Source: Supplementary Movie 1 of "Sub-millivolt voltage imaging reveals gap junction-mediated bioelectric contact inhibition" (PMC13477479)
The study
The authors engineer rEstus2s, a sensitive genetically encoded voltage indicator, and use it to image membrane potential in non-excitable human cell lines, asking how ion channels and gap junctions (built from connexins) shape it in single cells and in groups of touching cells.

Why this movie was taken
It compares four confluent HEK293T lines side by side, all with the connexins Cx43 and Cx45 knocked out by CRISPR-Cas9 and all stably expressing rEstus2s (green, at the cell membrane; dimmer when a cell depolarises, brighter when it hyperpolarises). Panels from left to right, as labelled: rEstus2s alone; rEstus2s plus Cx43 put back; rEstus2s plus ANO1, a calcium-activated chloride channel; rEstus2s plus KCa3.1, a calcium-activated potassium channel. Widefield epifluorescence at 23 °C, no stimulus described. The printed clock runs from 0.0 to 60.8 s, about 0.2 s per distinct frame; many frames are duplicates. Scale bar 50 µm. Brightness also varies between cells with expression level.

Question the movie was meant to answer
How does the membrane voltage signal of individual cells behave over about a minute in each confluent layer, and does it differ between the four lines?

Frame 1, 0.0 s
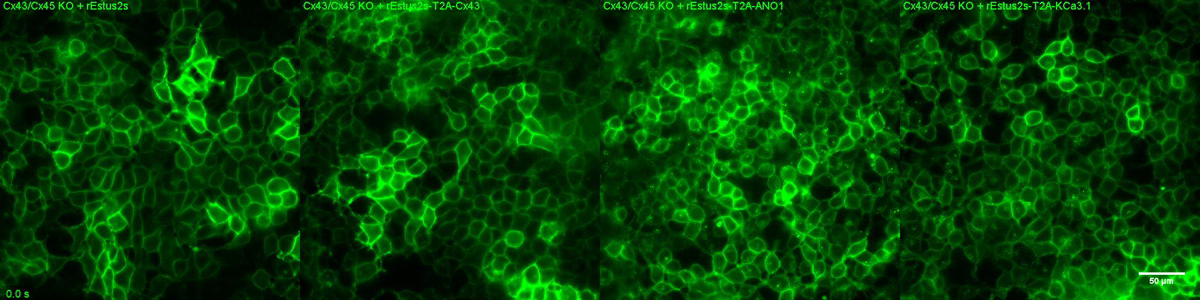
These are four confluent sheets of HEK293T cells, each cell carrying the voltage indicator rEstus2s in its plasma membrane. HEK cells are non-excitable: their resting potential is set by a few leak and potassium conductances, and because their membrane resistance is high, even a small current can shift it. Cx43 and Cx45 would normally link neighbours through gap junctions and average their voltages. With both knocked out, touching cells should be largely isolated electrically, so each can hold or change its own potential. Restoring Cx43 tests the effect of coupling. KCa3.1 should pull a cell toward the negative potassium potential when calcium rises, brightening rEstus2s, whereas ANO1 should pull it toward the chloride potential, which in HEK cells is probably less negative, so dimming is plausible.

At time zero, rEstus2s outlines the cells in all four lines, so the sensor has reached the surface, and the cells are packed against one another with only a few gaps. Puncta inside some ANO1 cells are probably sensor in intracellular compartments, which would not report surface voltage. Neighbours differ widely in brightness in every line, but one frame cannot separate expression level from membrane potential; only changes within a given cell over time can reveal voltage.

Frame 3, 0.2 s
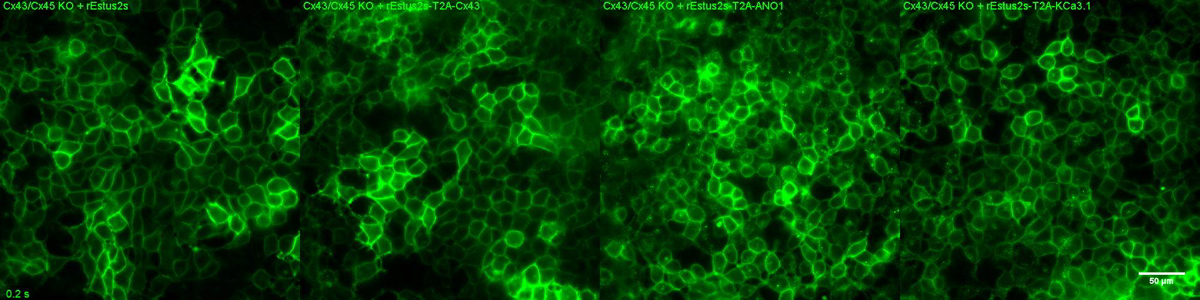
Over these 0.2 s no cell in any of the four lines makes a clear voltage change of its own. rEstus2s dims slightly everywhere at once, by about 2-5% in a typical cell of each line, and bright and dim neighbours keep their ranking, including within the bright Cx43 cluster. A loss shared by four separate sheets at the start of illumination is probably fast early bleaching or light adaptation of the sensor rather than depolarisation.

Beyond that shared loss, cells change by only a few percent, which fits cells sitting near rest. A HEK membrane probably charges over tens of milliseconds, so a large opening of ANO1 or KCa3.1 could have shifted a cell noticeably within this interval; none visibly did. It says nothing yet about slower drifts or rare events, nor whether Cx43 is equalising voltage. The bright-dim mosaic that persists in the Cx43 line probably owes much to sensor expression.

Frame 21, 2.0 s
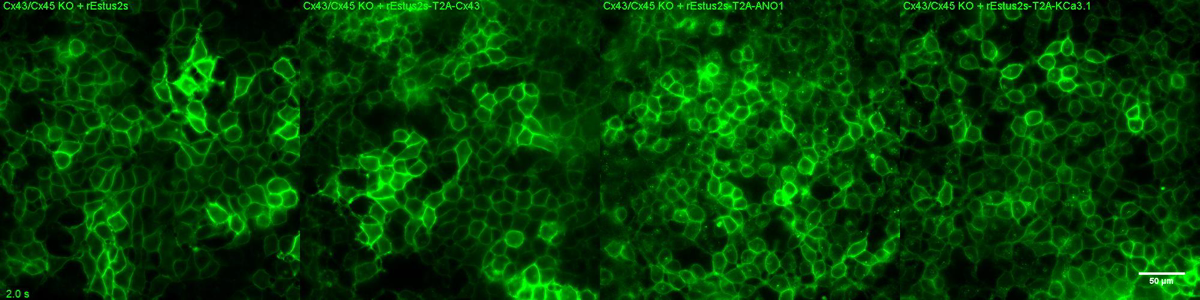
In the KCa3.1 line, individual cells now hyperpolarise spontaneously. One cell brightens by about 40% along its whole outline, including a thin process, from about 0.4 to 1.2 s and then stays bright. A second cell, well away from it, brightens by a similar amount and peaks near 2.0 s. Touching cells mostly stay level, so a focus shift or lamp flicker is unlikely, and delivery of new sensor to the membrane would be too slow.

The likely cause is a rise in calcium inside each cell that opens KCa3.1, so potassium efflux pulls the membrane toward the potassium potential; calcium is not imaged here. The first cell's rise takes most of a second, slower than membrane charging, so it probably follows calcium and channel opening.

The other lines already differ, on a smaller scale. In the ANO1 sheet one cell with a drawn-out process dims by more than 10% near 1.0 s and then recovers, a brief depolarisation of the kind chloride efflux through ANO1 would give. Sensor-only cells drift by up to about 8%, each on its own course, while Cx43 cells hold still.

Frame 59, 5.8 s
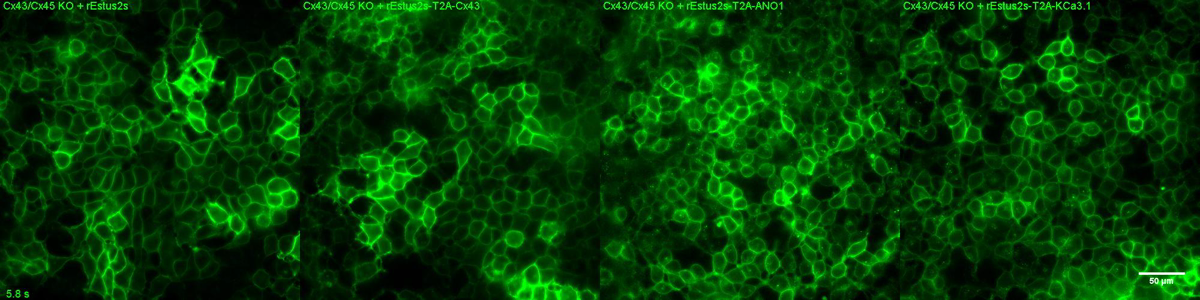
In the KCa3.1 line, hyperpolarisation reverses in some cells while others begin it. The cell that peaked at 2.0 s fades around its whole outline within about 1 s and is still dim at 5.8 s, whereas the cell with the thin process stays bright. A rounder cell and the cell just below it, which bears a curved process, both brighten by about 40% from about 2.2 s and hold that level. A cell near another gap follows from about 3 s. The fading is probably repolarisation as calcium is cleared and KCa3.1 closes, letting leak currents dominate.

Most episodes are staggered, as expected without connexin coupling, but the pair that rose together shows that touching cells can share one. A shared calcium signal or a cytoplasmic bridge left from division could link them; both are guesses.

ANO1 cells now show the opposite polarity. Single outlines dim by up to about 14% for under a second, near 2.8 s for example, and recover, which bleaching cannot do, so brief depolarisation is likely. Sensor-only cells wander both ways by up to about 10%; Cx43 cells stay level.

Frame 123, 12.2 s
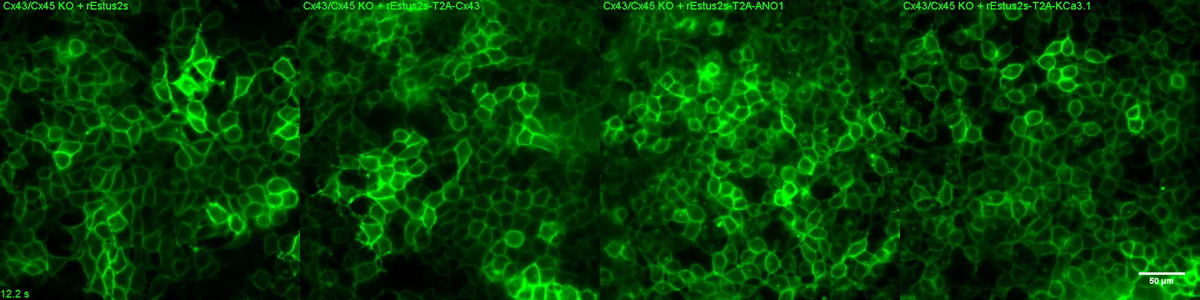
KCa3.1 cells keep producing hyperpolarisations of their own, and these now include complete rise-and-fall episodes. One cell, at rest at 6.8 s, brightens by about 40% by 8.0 s, peaks again near 8.8 s and is back by about 9.6 s, as if two calcium pulses came in quick succession. Later a rounded cell flares from a nearly flat baseline to about 50% above it near 11.2 s and is close to rest by 12.2 s, so its episode lasts under about 2 s. Repeated opening of KCa3.1, with leak currents restoring rest, would explain both. In a row of touching cells low in the sheet, two neighbours pulse almost in step, so not every cell acts alone.

The ANO1 line shows clear depolarising dips. One of its brightest cells, beside the central gap, dims by about 20% near 6.0 s and recovers within about a second, and a cell with a drawn-out process does the same near 9.6 s. Sensor-only cells fluctuate both ways by up to about 14%, probably as small currents act on isolated, high-resistance membranes. Cx43 cells stay flat.

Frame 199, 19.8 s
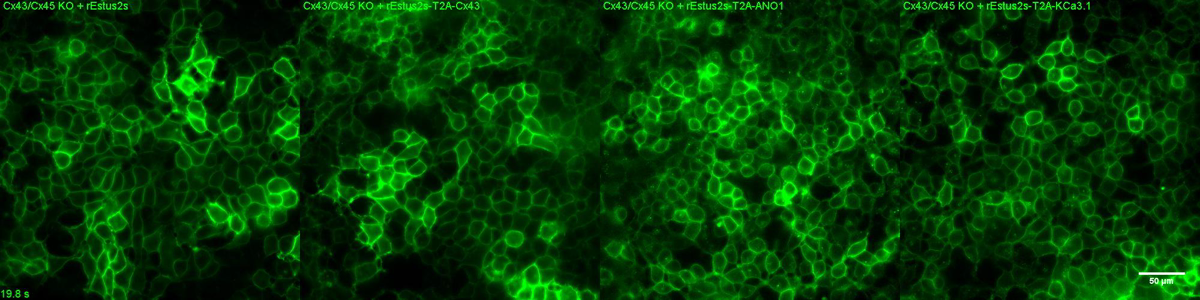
The KCa3.1 line stays as active as before, with cells still hyperpolarising on separate schedules. A polygonal cell low in the sheet, the one that peaked at 2.0 s, pulses near 13.6 s, again near 15 s, then stays bright from about 16 to 17.8 s, each time roughly 30% above its resting brightness. The rounded cell that flared near 11.2 s flares again, more weakly, near 17.0 s. At 19.8 s a cell bordering the large gap is at the peak of a rise of over 40%. The same cells firing repeatedly, some for a second and some longer, fits calcium pulses of varying length reopening KCa3.1, though calcium is not measured. The steady brightness of the cell with the thin process fits a KCa3.1 conductance that has stayed open.

ANO1 cells keep depolarising briefly: the bright cell beside the central gap dims by about 20% near 14.2 and 17.4 s, each time for around a second. Sensor-only cells drift up and down by up to about 11%. Cx43 cells show no single-cell event.

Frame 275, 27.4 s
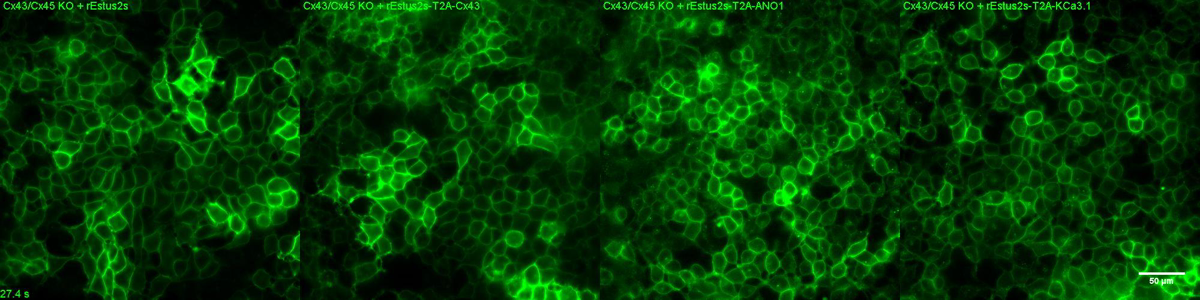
The KCa3.1 sheet keeps up its activity, and several cells repeat earlier hyperpolarisations. The cell bordering the large gap falls from its 19.8 s peak within a second, rises again near 21 and 23 s, then goes quiet. The rounded cell that fired at 11.2 and 17.0 s flares once more near 20.8 s. The small cell that pulsed near 8 s produces a second double episode, up about 40% near 25.2 s and again near 26.8 s. A polygonal cell in the middle of the sheet instead brightens at about 23 s and holds for 2-3 s. Short bursts and longer plateaus would follow if calcium in each cell rises either briefly or for longer; the flat tops suggest a membrane held near the potassium potential, which is a guess.

ANO1 cells go on dipping, by up to about 16% for about a second. Sensor-only cells show their largest changes so far: one brightens by about 17% near 21.8 s and another dims by about 13% near 25.0 s, so uncoupled cells fluctuate without an added channel. Cx43 cells remain level under the same imaging.

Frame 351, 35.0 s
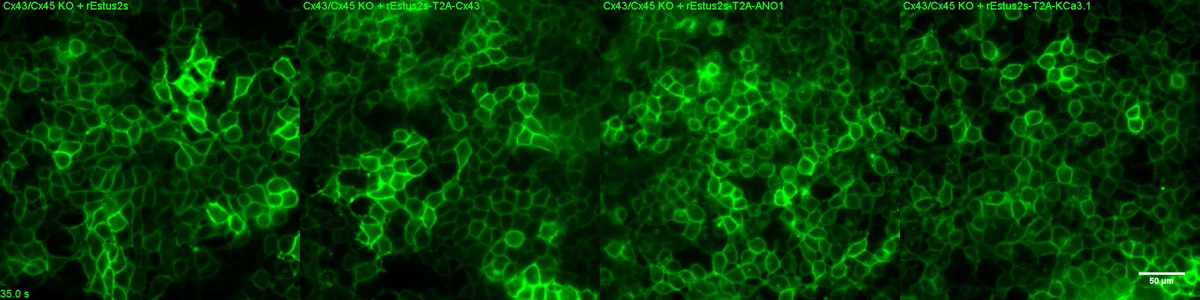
The KCa3.1 cell with the thin process, bright since about 1 s, finally repolarises: its outline drops by about 20% between 28 and 29 s, then recovers for a second or two near 34 s. Its long brightness was therefore largely voltage, with KCa3.1 probably open for nearly half a minute. Other cells act on their own schedules. A bright oval cell makes a brief pulse at 28.8 s and returns to its usual level, a cell edging the gap low in the sheet hyperpolarises by about 35% from 29 to 32 s, and the small double-pulsing cell fires a third time near 34-35 s.

In the ANO1 line the very bright cell beside the central gap is caught in a dip of nearly 20% at 35.0 s, like its earlier ones. Repeated reversible dimming of a single outline points to brief depolarisation, probably chloride efflux through calcium-opened ANO1, rather than bleaching. Near 30 s two nearby cells dip about a second apart, so each keeps its own time.

In the sensor-only line two touching cells dim together by up to about 17% near 33 s. Cx43 cells stay flat.

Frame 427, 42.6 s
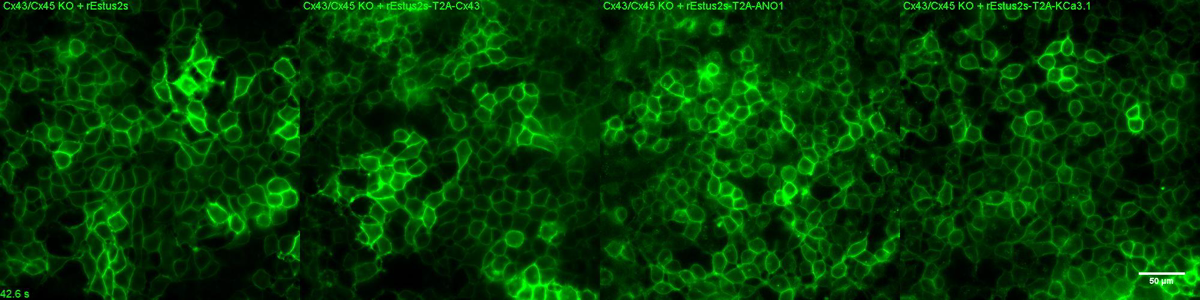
KCa3.1 cells now show several long hyperpolarisations beside the short ones. A polygonal cell in the middle of the sheet, about 25% brighter since 34 s, holds that plateau to about 41 s and is fading at 42.6 s. A cell with a thin process near the bright cluster rises by a similar amount near 39 s, stays up for about 2 s and falls by 42.6 s. The bright oval cell pulses again near 37 s, and another cell low in the sheet is just starting at 42.2 s. Plateaus with flat tops fit KCa3.1 staying open while calcium stays raised, and the falls fit its closing.

ANO1 depolarisations also come in two lengths. One cell dips by about 20% near 36.6 s for less than a second, whereas the bright neighbour of the cell that dipped at 35.0 s stays dim from about 37 to 42 s before recovering. A longer calcium rise would hold ANO1 open longer, though calcium is not imaged. Sensor-only cells fluctuate both ways by up to about 14%, and Cx43 cells remain steady.

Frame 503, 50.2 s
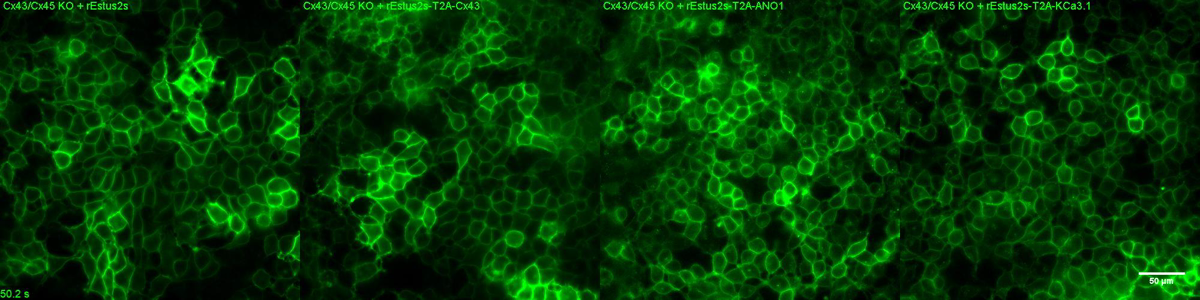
KCa3.1 cells continue to hyperpolarise, one of them switching between two levels. A polygonal cell low in the sheet, about 25-30% brighter since about 42.4 s, drops to rest near 47 s and within a second is back up, where it stays to 50.2 s. Such abrupt steps suggest that KCa3.1 closes and reopens almost fully, with calcium crossing its activation range. A cell beside a gap makes one short pulse, up about 25% near 46.4-46.6 s and back by about 48.8 s, and a group at the sheet's upper edge begins a slow sustained brightening from about 46 s. In the row of touching cells low in the sheet, the two neighbours that pulsed together earlier do so again near 45 s, so they remain linked in some way despite the connexin knockout.

ANO1 cells keep dipping, by 15-18% near 48.6 and 49.8 s for example. Sensor-only cells drift both ways by up to about 14%. Cx43 cells show no event above a few percent, so voltage there is steadier than in the other three lines.

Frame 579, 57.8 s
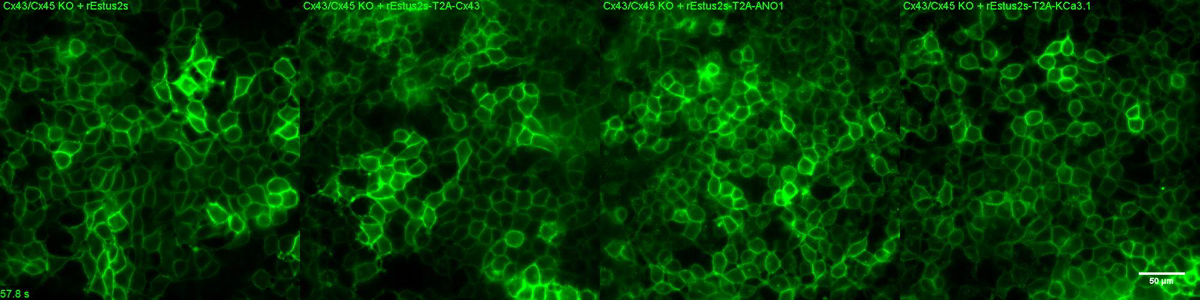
KCa3.1 activity continues without decline. One cell flares by over 40% for about a second near 50.8 s, and another by about 30% near 52.4 s, close to the size of the 11.2 s flare. The cell with the thin process near the bright cluster hyperpolarises again from about 50 to 53 s and falls by 54 s. The cell that had switched between two levels returns to rest near 55 s. A cell in the middle of the sheet brightens by almost 30% from about 55.6 s and stays bright, and the cell that pulsed near 46 s makes a smaller pulse near 51 s. Cells starting and stopping independently, at a steady overall pace, fit ongoing calcium signals opening KCa3.1 in each, with no sign that the supply of such signals runs down.

ANO1 cells dip as often as before, individual outlines losing about 17% near 51.4, 53.0 and 57.4 s for a second or two. Sensor-only cells change by up to about 12% in either direction. Cx43 cells stay level, as expected if coupling spreads each cell's current across its neighbours.

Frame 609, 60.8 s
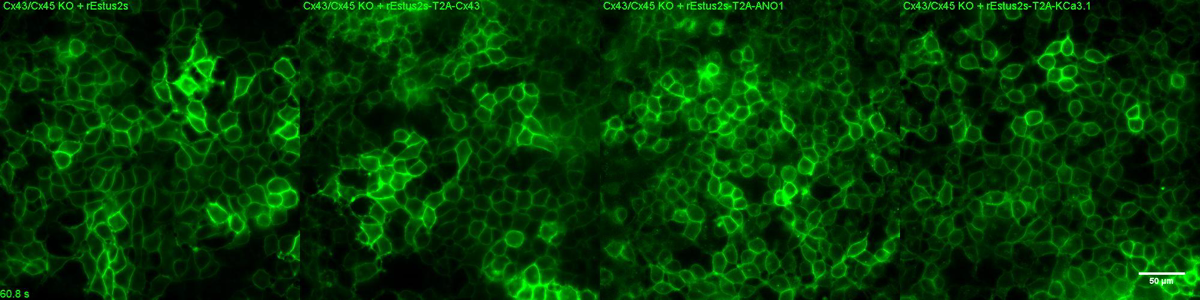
The lines keep their separate behaviour to the end. In the KCa3.1 sheet the rounded cell that flared near 11.2, 17.0 and 20.8 s flares again, up about 30% near 59.8 s, while the mid-sheet cell that brightened near 55.6 s repolarises. In the ANO1 sheet the cell with a drawn-out process depolarises, losing about 20% by 60.8 s, and others dip near 59.8 and 60.6 s. Sensor-only cells still drift, one rising by about 14%. Cx43 cells stay flat.

Across the minute, uncoupled cells fluctuate both up and down, ANO1 biases the brief events toward depolarisation, and KCa3.1 toward larger hyperpolarisation. The simplest reading is that spontaneous calcium signals, not measured here, open either channel, and the ion it passes sets the direction. Cells with Cx43 vary about four times less than sensor-only cells, which fits gap junctions sharing each cell's current among many neighbours; in other work, lone HEK293T cells were also about four times more volatile than confluent ones (PMC11132041). Adding Cx43 to the ANO1 or KCa3.1 line would test this directly.

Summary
HEK293T cells have high membrane resistance, so small currents can shift their potential, and rEstus2s reports this as brightness around each cell's outline. Without Cx43 and Cx45, touching cells should be largely isolated electrically.

Apart from a shared early dimming and slow bleaching, the four lines behave differently for the whole minute. Sensor-only cells fluctuate individually, up and down, typically by a few percent and occasionally by up to about 17%. ANO1 cells mainly show brief dips, up to about 20% for about a second, some longer. KCa3.1 cells brighten by up to about 50%, in pulses of about a second (such as 11.2 s, repeated near 17.0, 20.8 and 59.8 s) or plateaus of several to nearly 30 s. Their activity does not decline. Cx43 cells stay almost flat.

Calcium rises probably open both channels: potassium efflux through KCa3.1 then hyperpolarises, chloride efflux through ANO1 depolarises, and leak currents restore rest. Calcium was not imaged.

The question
The lines differ in size and direction. Within-cell variation over seconds is about 1.6% of brightness in sensor-only cells, 0.4% with Cx43, 1.7% with ANO1 (skewed toward dimming) and 3% with KCa3.1 (skewed toward brightening). The best evidence is 5.8-12.2 s, with ANO1 dips at 6.0 and 9.6 s and KCa3.1 flares at 8.0 and 11.2 s, and 57.8-60.8 s, when the same kinds of event continue.

The Cx43 sheet, compared with sensor-only, supports the idea that coupling averages out single-cell fluctuations; in the paper's other movie, confluent HEK293T cells with their own connexins are similarly quiet. It remains one field per line. The movie does not show the trigger, the changes in millivolts, or absolute resting potentials, because expression also sets brightness.

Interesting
First, Cx43 cells are quiet even as a whole sheet, so they are not simply fluctuating in unison. Sharing each cell's current over many membranes would shrink and smooth it, as proposed for coupled HEK293T clusters (PMC11132041). The quiet is clear; the cause is likely, not shown. A gap junction blocker should bring back the fluctuations, and a coupling-dead Cx43 should fail to quiet them.

Second, ANO1 dips are mostly brief. At -60 to -100 mV ANO1 is half-activated only at about 3-5 µM calcium (PMC4704509), so local pulses close to the channel may be needed. I am moderately confident. A membrane-targeted red calcium indicator and altered external chloride would test this, as TRAM-34 would test KCa3.1.

Third, a few touching pairs in the KCa3.1 and sensor-only lines change almost in step, although most neighbours do not. A HEK293 double knockout showed no gap junction coupling (PMC11346430), so a cytoplasmic bridge between sister cells or a shared calcium signal are guesses. Dye injection or dual patch clamp of such pairs would separate them.

